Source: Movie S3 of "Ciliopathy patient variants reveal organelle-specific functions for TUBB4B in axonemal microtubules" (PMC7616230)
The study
The authors examine TUBB4B variants found in patients with primary ciliary dyskinesia, a disease of motile cilia, using patient airway cells, mutant mice, cultured cell lines and purified tubulin. Airway cells from patients and from controls are filmed by high-speed video microscopy.

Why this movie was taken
It is the control side view, for comparison with side views of patient cultures; another movie shows a control culture en face. It shows a nasal epithelial cell culture from a healthy female, with no patient variant. It is a single greyscale transmitted-light panel with no fluorescent marker or colour code. The cells are seen in profile, with the ciliated surface running diagonally across the frame. The methods give a 20X phase contrast objective, 37 °C and more than 500 frames per second for human samples, but the exact settings for this clip are not stated. Playback is 12 frames per second, 250 frames in all. No clock or scale bar is visible in the frames supplied.

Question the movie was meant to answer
What do the cilia of a healthy control nasal culture look like from the side, and how, if at all, do they move over time and relative to one another?

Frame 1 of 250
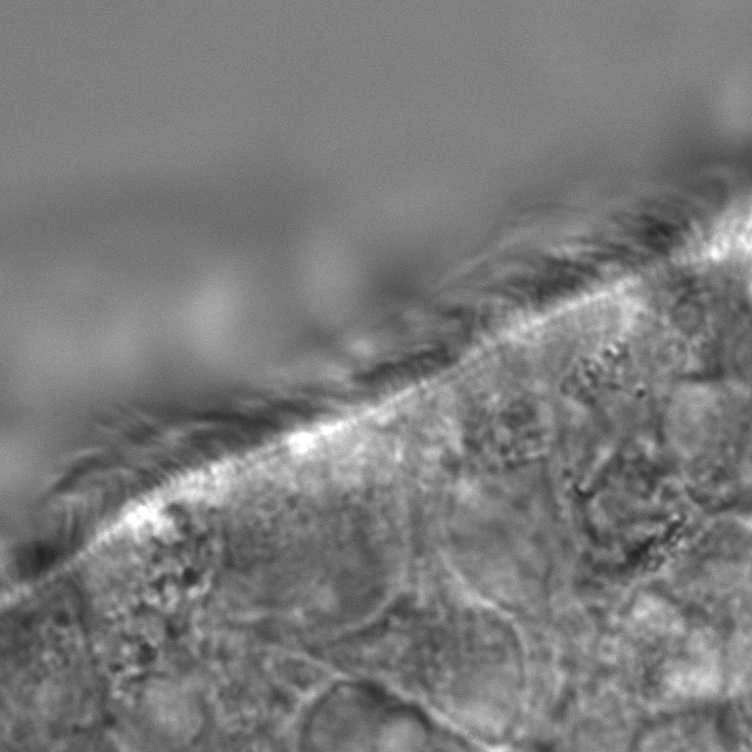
This is the edge of a human nasal epithelium, where multiciliated cells each carry a dense brush of motile cilia. Each cilium is built on an axoneme, normally nine microtubule doublets around a central pair, assembled from α- and β-tubulin, with TUBB4B one of the β-tubulin isotypes. Dynein arms slide neighbouring doublets, and because the doublets are anchored at the basal body, sliding becomes bending. In healthy airway, cilia typically beat around ten times a second, with a fast, extended power stroke and a recovery stroke swept low over the cell, slightly out of phase with their neighbours, so that mucus is carried along. This culture has no patient variant, so it sets the reference for cilium number, length and beating.

Here the cells carry a nearly continuous ciliary coat above a sharp, phase-bright apical border, probably where the basal bodies and their dense apical cytoskeleton lie. Fine striations at the border mark closely packed ciliary bases. Many shafts are curved and lean toward the same end of the edge, some lying almost flat and others arching higher, which suggests shared polarity and different beat phases. One frame cannot prove motion. Below, the cytoplasm holds granules and rounded outlines, probably nuclei or cell boundaries.

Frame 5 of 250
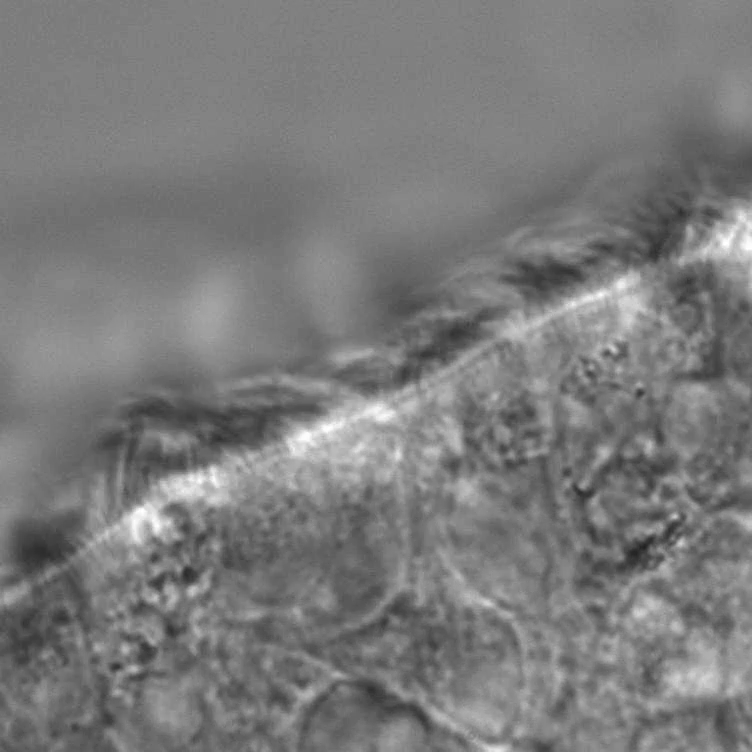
The cilia are beating actively: within four frames they change shape while the granules and outlines in the cells below stay put, so the axonemes are bending and the tissue is not drifting. The clearest change is at the lower end of the edge, where cilia that lay curved over toward that end stand up, until their lower shafts rise steeply from the apical border while their outer parts remain curved. This fits a bend travelling from base to tip, as dynein-driven sliding shifts between opposite sides of the axoneme. The standing shafts may be entering the power stroke, but a full cycle is needed to tell it from recovery.

Near the middle of the edge, flattened cilia also lift into a low arch, while those farther up remain strongly inclined. Neighbouring stretches are therefore at different beat phases, as expected of a metachronal wave, though its travel is not yet established.

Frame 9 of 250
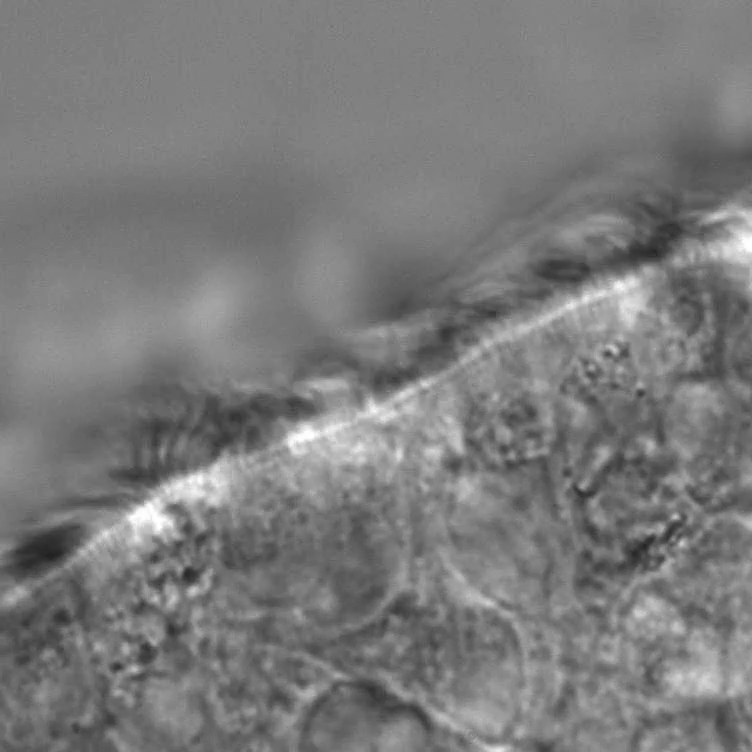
The beat is now passing from one stretch of the ciliary coat to the next, the first direct evidence here for a metachronal wave. At the lower end, the zone of upright cilia shifts up the edge onto neighbouring, previously inclined cilia. Behind it, where shafts stood steeply at the previous note, cilia now lie low over the surface, pointing toward the lower end. The shift builds frame by frame, so neighbours seem to run the same cycle with a small lag, probably through hydrodynamic coupling between cilia of shared polarity.

The upright cilia therefore seem to swing down toward the lower end, opposite to the wave's travel. If that swing is the power stroke, the wave is antiplectic, but overlapping shafts hide individual cilia and a recovery sweep is not excluded. Near the upper end, cilia lift into a taller, smoother arch, so that stretch is beating too. The cell bodies stay still.

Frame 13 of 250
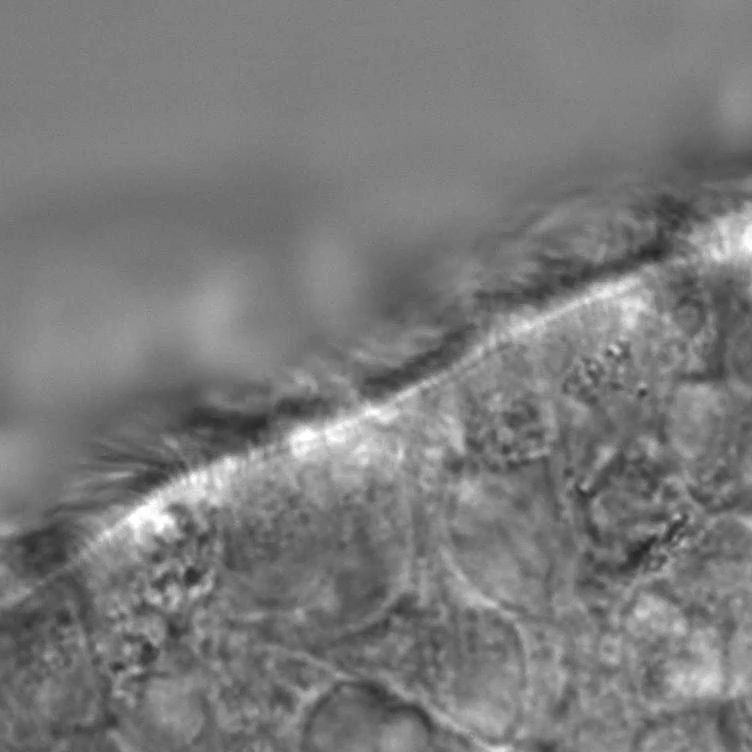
The cilia that stood upright near the lower end now swing over toward that end. Their shafts splay, tilt within one or two frames, and finish as a fan of fairly straight cilia still anchored at the apical border. An extended shaft pivoting from its base is the form expected of a power stroke, so this strengthens the earlier reading of its direction, probably driven by dyneins on one side of the axoneme.

Just up the edge, neighbouring cilia run the same steps slightly later: they stand at frames 9–10, hook at 11, then drop into a dense, low layer by 13. That low layer therefore looks like the end of a delayed swing rather than a different stroke, though overlap hides the individual tips. Near the middle, another group stands briefly and then lies low as well.

Adjacent groups thus occupy different beat phases, but the upright zone cannot be followed as one unbroken crest, so an antiplectic wave remains provisional. The cell bodies shift only slightly.

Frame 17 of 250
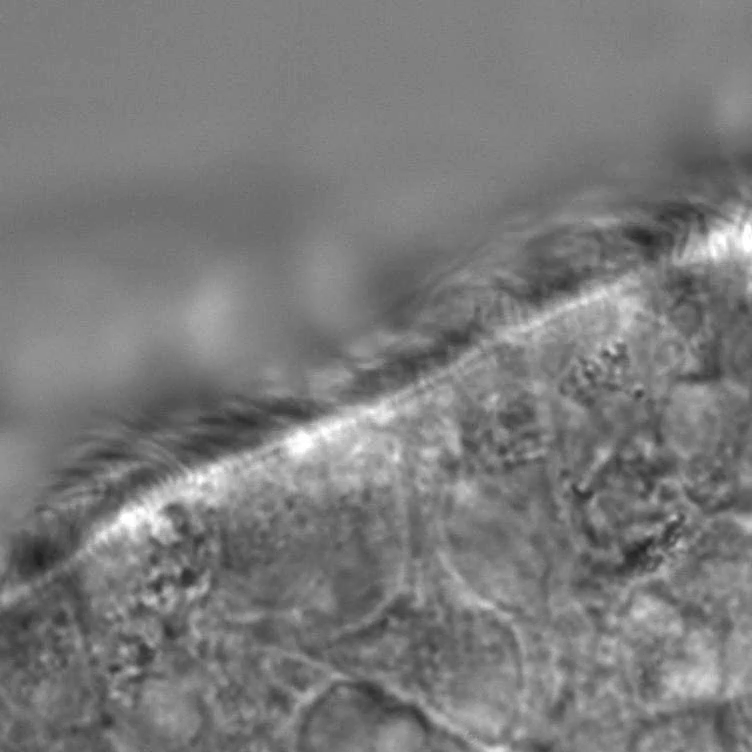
The cilia near the lower end finish their swing and begin to re-bend, as expected when a power stroke gives way to recovery. Their straight fan first drops further toward that end. Over the next two or three frames the shafts become smooth arches, with bases rising from the apical border while tips still point the way they swung. A base moving back ahead of its tip suggests a new bend starting proximally, probably as dynein activity switches to the opposite side of the axoneme.

Just up the edge, the cilia that had flattened lift gradually into a thicker layer of inclined shafts, and farther up others steepen at their bases beneath a long, low arch. Neighbouring groups therefore remain phase-shifted. The lower cilia again resemble their curved starting posture, hinting at a cycle of about 16 frames, but that needs another repeat and cannot be converted to hertz without the clip's true frame interval.

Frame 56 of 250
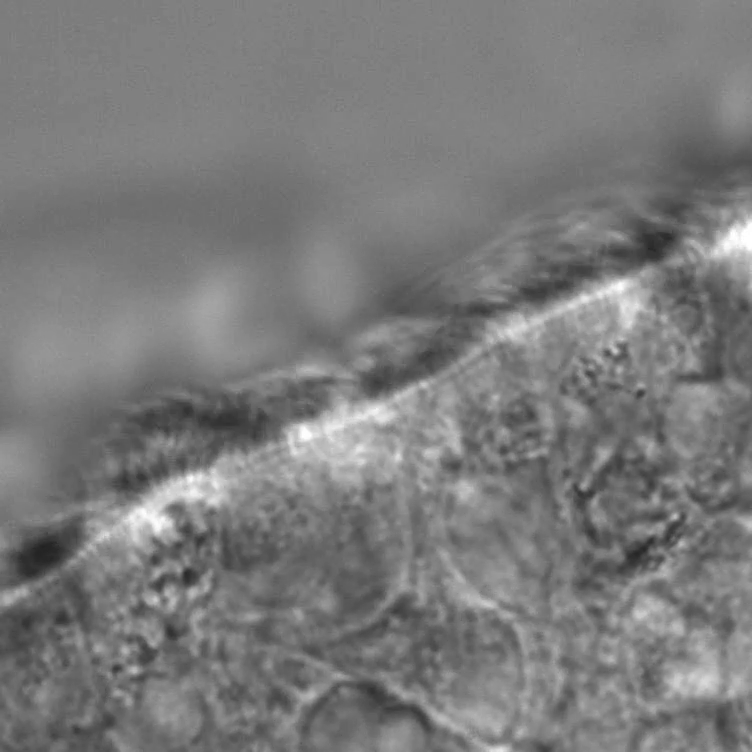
The cilia are beating steadily: the coat has kept its coverage, apparent length and waveform, and the cycle of about 16 frames has now repeated, with the lower-end cilia standing beneath curved outer parts at frames 40 and 56. If every frame of a recording faster than 500 per second were kept, that would exceed 31 Hz, implausible for human airway, so the clip was probably subsampled or filmed more slowly.

The beat is asymmetric. Standing cilia sweep toward the lower end in roughly four to six frames, finishing low and fairly straight, then take about ten to arch from their bases and rise again. This supports a fast power stroke toward that end and a slower recovery, probably as dynein activity switches sides. Just up the edge, cilia hook at frame 44 and lie low by 46, lagging their neighbours, which strengthens the antiplectic reading locally.

The epithelium itself now rocks back and forth as one piece, mainly along its edge, by roughly a tenth of a standing cilium's length and about once every 15–18 frames. A rhythm so close to the beat suggests that the cells recoil as their cilia push on the fluid, although stage vibration is not excluded.

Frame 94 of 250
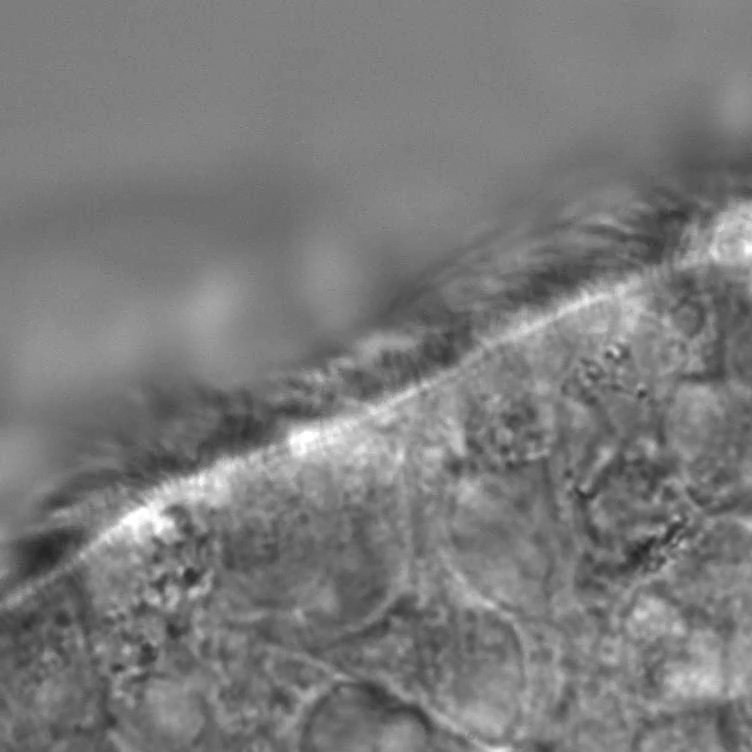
The cilia keep the same beat: a little over two cycles on, the coat has the same coverage, apparent length and waveform. The lower-end cilia curve over upright bases again at frame 88, as at 56, and lie splayed at 94 much as at 78, so the period there holds near 16 frames. Their different posture now is only a later beat phase. Such regularity implies steady ATP supply and dynein switching, which in motile cilia generally depends on the central pair and radial spokes.

The wave can now be followed more continuously, at least over a short stretch. From frames 84 to 92 the upright zone moves up the edge; by 90, cilia at its lower margin already lie low while their neighbours still stand. Those neighbours then swing toward the lower end, opposite to the wave. This strengthens the local antiplectic reading, which in models helps keep extended cilia from crowding during the power stroke (PMC5845650).

The tissue rocks more widely than before, by about a seventh of a standing cilium's length, reaching toward the upper end near frames 61, 76 and 90. It moves that way around the time the lower-end cilia sweep the opposite way, as recoil would predict.

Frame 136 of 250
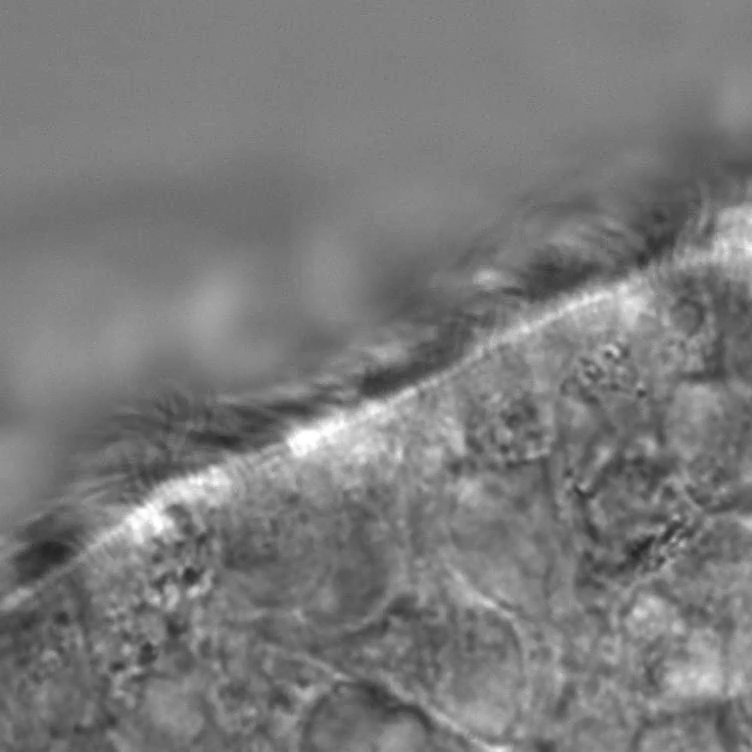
The epithelium is sustaining its ciliary beat, with no visible loss of coverage, apparent length or waveform. Near the lower end, cilia at frame 136 repeat their posture at 120, and those at 126 resemble 94, so the local period remains about 16 frames. The rocking of the tissue shrinks to a small fraction of its earlier size between about frames 117 and 130, although the cilia keep beating.

Just up from the lower end, this cycle again separates the two strokes. Cilia arch and hook through 120–124, open into straighter shafts by 130, then sweep low toward the lower end by 132–134 before their bases begin to rise at 136. This supports hooks belonging to late recovery.

The beat rate is not the same along the whole edge. Cilia near the upper end have been repeating about every 18 frames, and those between them and the middle about every 14, so neither stays in step with the lower half. Groups drifting in and out of step would push on the tissue together at some times and against each other at others, which probably explains why the rocking has faded here.

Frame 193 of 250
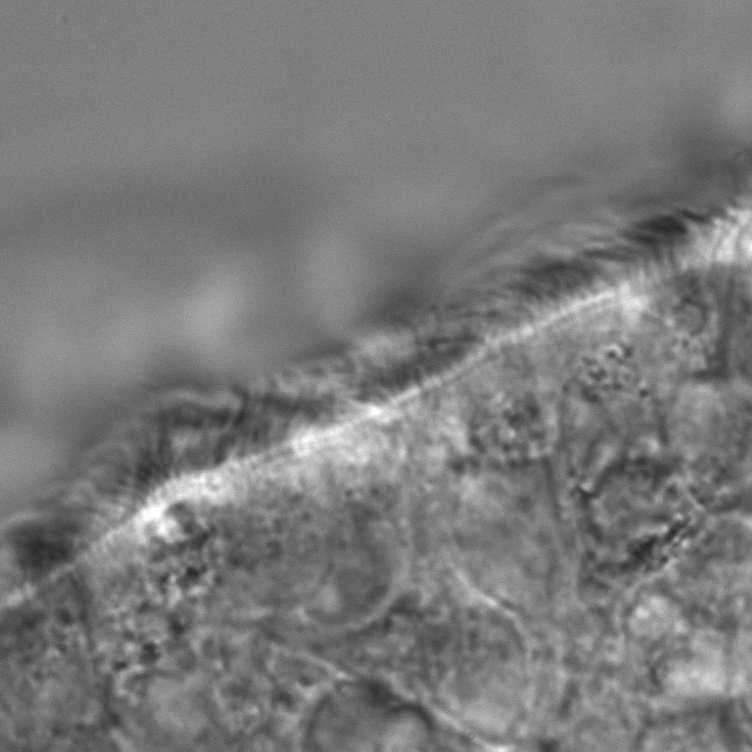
The epithelium is still maintaining its ciliary beat, with no visible fatigue or loss of coverage, apparent length or waveform. The lower-end group has swept low again by about 183 and its bases re-bend by 185, roughly three 16-frame cycles after the same steps near 134–136, so the local rate is holding. The opposite posture at 193 is only a different beat phase.

The two strokes stay unequal: cilia hooked at 177 extend and sweep low in four to six frames, then spend about ten arching and standing again by 193. From 189 to 193, the upright zone shifts up the edge against that sweep, again locally antiplectic.

Upper-end cilia happen to look somewhat alike at 177 and 193, but over this interval they still repeat about every 18–19 frames, standing near 152 and 171, so they keep their slower rate. The cell bodies rock modestly as a unit, by roughly a tenth of a standing cilium's length or less. Because granules and apical border shift together, the basal bodies probably stay anchored while the whole sheet moves.

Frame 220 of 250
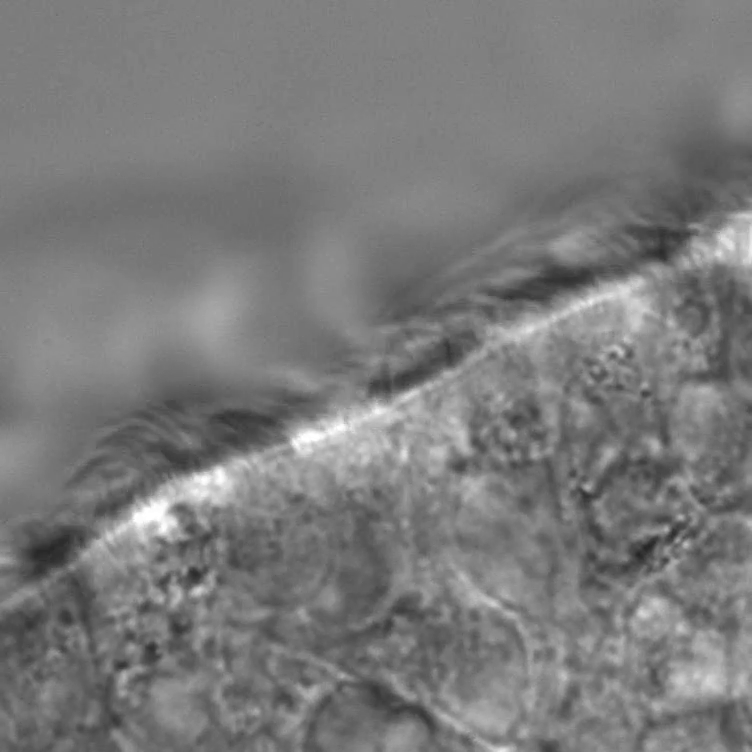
The epithelium keeps its ciliary beat with the same coverage, apparent length and waveform. Lower-end cilia arch over rising bases at frame 220 almost exactly as at 204, so the period of about 16 frames still holds there. Within that cycle they stand by 208, fan out and sweep low toward the lower end by 214–216, then re-bend from their bases by 218–220, again a faster swing and a slower return.

The local wave shows again, as upright shafts appear at the lower end at 208 and just up the edge by 210–212. Cilia near the middle stand at about 206, lie low by 210–214 and rise again by 218–220. They may therefore follow the lower end by most of a cycle or lead it slightly, and one wave joining the two is not established.

Upper-end cilia do not repeat between 204 and 220 as the lower end does, in keeping with their slower rate of about 18 frames. The rocking grows again: the tissue moves toward the upper end from 210 to 216 while the lower-end cilia sweep the other way, as recoil would predict.

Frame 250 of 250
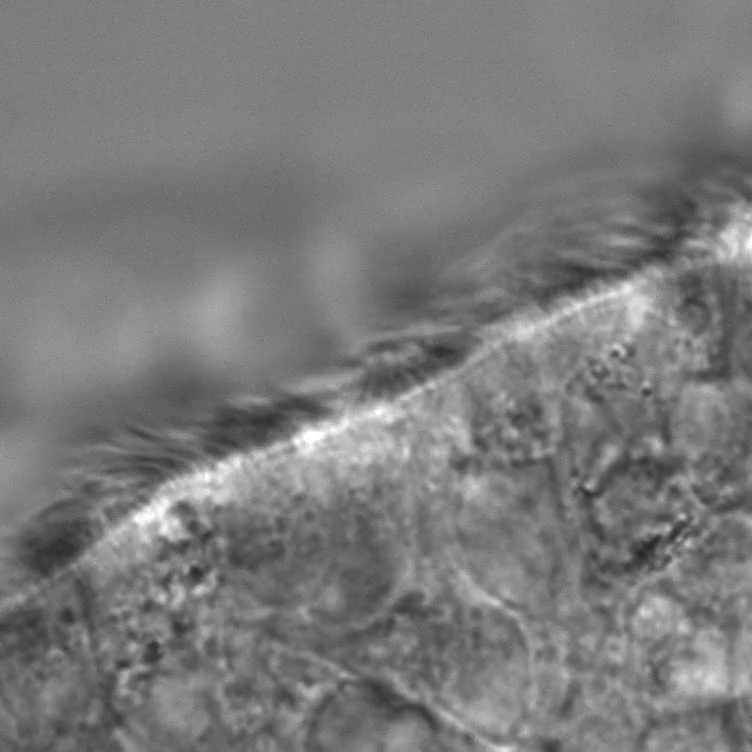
The cilia end the clip beating as they began, roughly sixteen lower-end cycles later, with no visible loss of coverage, apparent length or waveform. Lower-end cilia stand by about 242–244, fan out at 246 and lie low by 248–250, much as at 234, so the 16-frame cycle holds.

The upper-end cilia show a similar stroke. They lie low through 238–240, their bases steepen at 242, they curl upright at 244–246, and they extend toward the lower end by 248–250, so their curling is probably late recovery. They stand near 228 and again near 246, about 18 frames apart, so their present near-match with the lower end looks temporary rather than part of one fixed wave along the edge.

The tissue now rocks most strongly, by about a fifth of a standing cilium's length, moving toward the upper end from 241 to 247 as cilia at both ends turn to swing toward the lower end. Groups briefly in step probably push together and make the recoil larger.

For the control, the side view shows dense cilia with intact bending, shared polarity and local phase lags. Fluid transport itself is not measured here.

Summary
Multiciliated cells of a healthy nasal epithelium bend hundreds of axonemes in an ordered rhythm. In such axonemes, dyneins slide doublets anchored at basal bodies, and sliding becomes bending. At frame 1 the cells carry a dense, nearly continuous coat of curved cilia with shared lean. Lower-end cilia stand by frame 5, swing out as a straight fan by 13 and re-bend from their bases by 17. They repeat this cycle about every 16 frames, roughly sixteen times by frame 250. The likely power stroke takes four to six frames and the curled return about ten. Upright posture shifts up the edge while cilia swing the opposite way, clearest at frames 84–92 and 189–193, consistent with a locally antiplectic wave. The rate is not uniform: cilia between the middle and the upper end repeat about every 14 frames and those near the upper end about every 18–19. The whole epithelium also rocks along its edge at close to the ciliary rhythm, faintly near frames 117–130 and most strongly after 220, when it moves by about a fifth of a standing cilium's length. Coverage, apparent length and waveform persist to frame 250. Rate in hertz remains unknown without the true frame interval.

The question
The movie answers most of it clearly. Healthy control cilia form a dense, similarly oriented coat and all visible stretches beat, with large, asymmetric bends (frames 1–17). The lower-end rhythm repeats near 16 frames throughout (40, 56, 120, 136, 204, 220). Neighbouring groups beat with phase lags, shown best at 84–92 and 189–193. One wave along the whole edge is not supported, because stretches nearer the upper end keep different rates and so drift in phase against the lower half. The clip cannot give absolute frequency, absolute ciliary length, axonemal structure or fluid transport, and one control field cannot define the normal range.

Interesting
First, the cell bodies rock together as one piece, in cycles of roughly 14–18 frames, and tend to move toward the upper end as lower-end cilia sweep toward the lower end. This is probably recoil of a loosely held tissue from its own ciliary thrust; healthy nasal spheroids can even be spun by their cilia (PMC5364668), and the sparsely ciliated patient side views in this study barely rock. Confidence is moderate, because stage vibration was not measured; filming before and after arresting the beat would test it.

Second, the beat rate changes between stretches of the edge and stays different throughout. Separate cells or groups with their own intrinsic rate and weak coupling across their boundaries could explain it, as could cells overlapping in depth. Confidence is high for the different rates, low for the cause. Frequency and phase maps from en face recordings with marked cell borders would help.

Third, the rocking waxes and wanes while the cilia beat on. Groups at different rates would drift in and out of step, adding and then cancelling their thrust. Confidence is low; recording rocking together with the phase of each group over many cycles would test it.

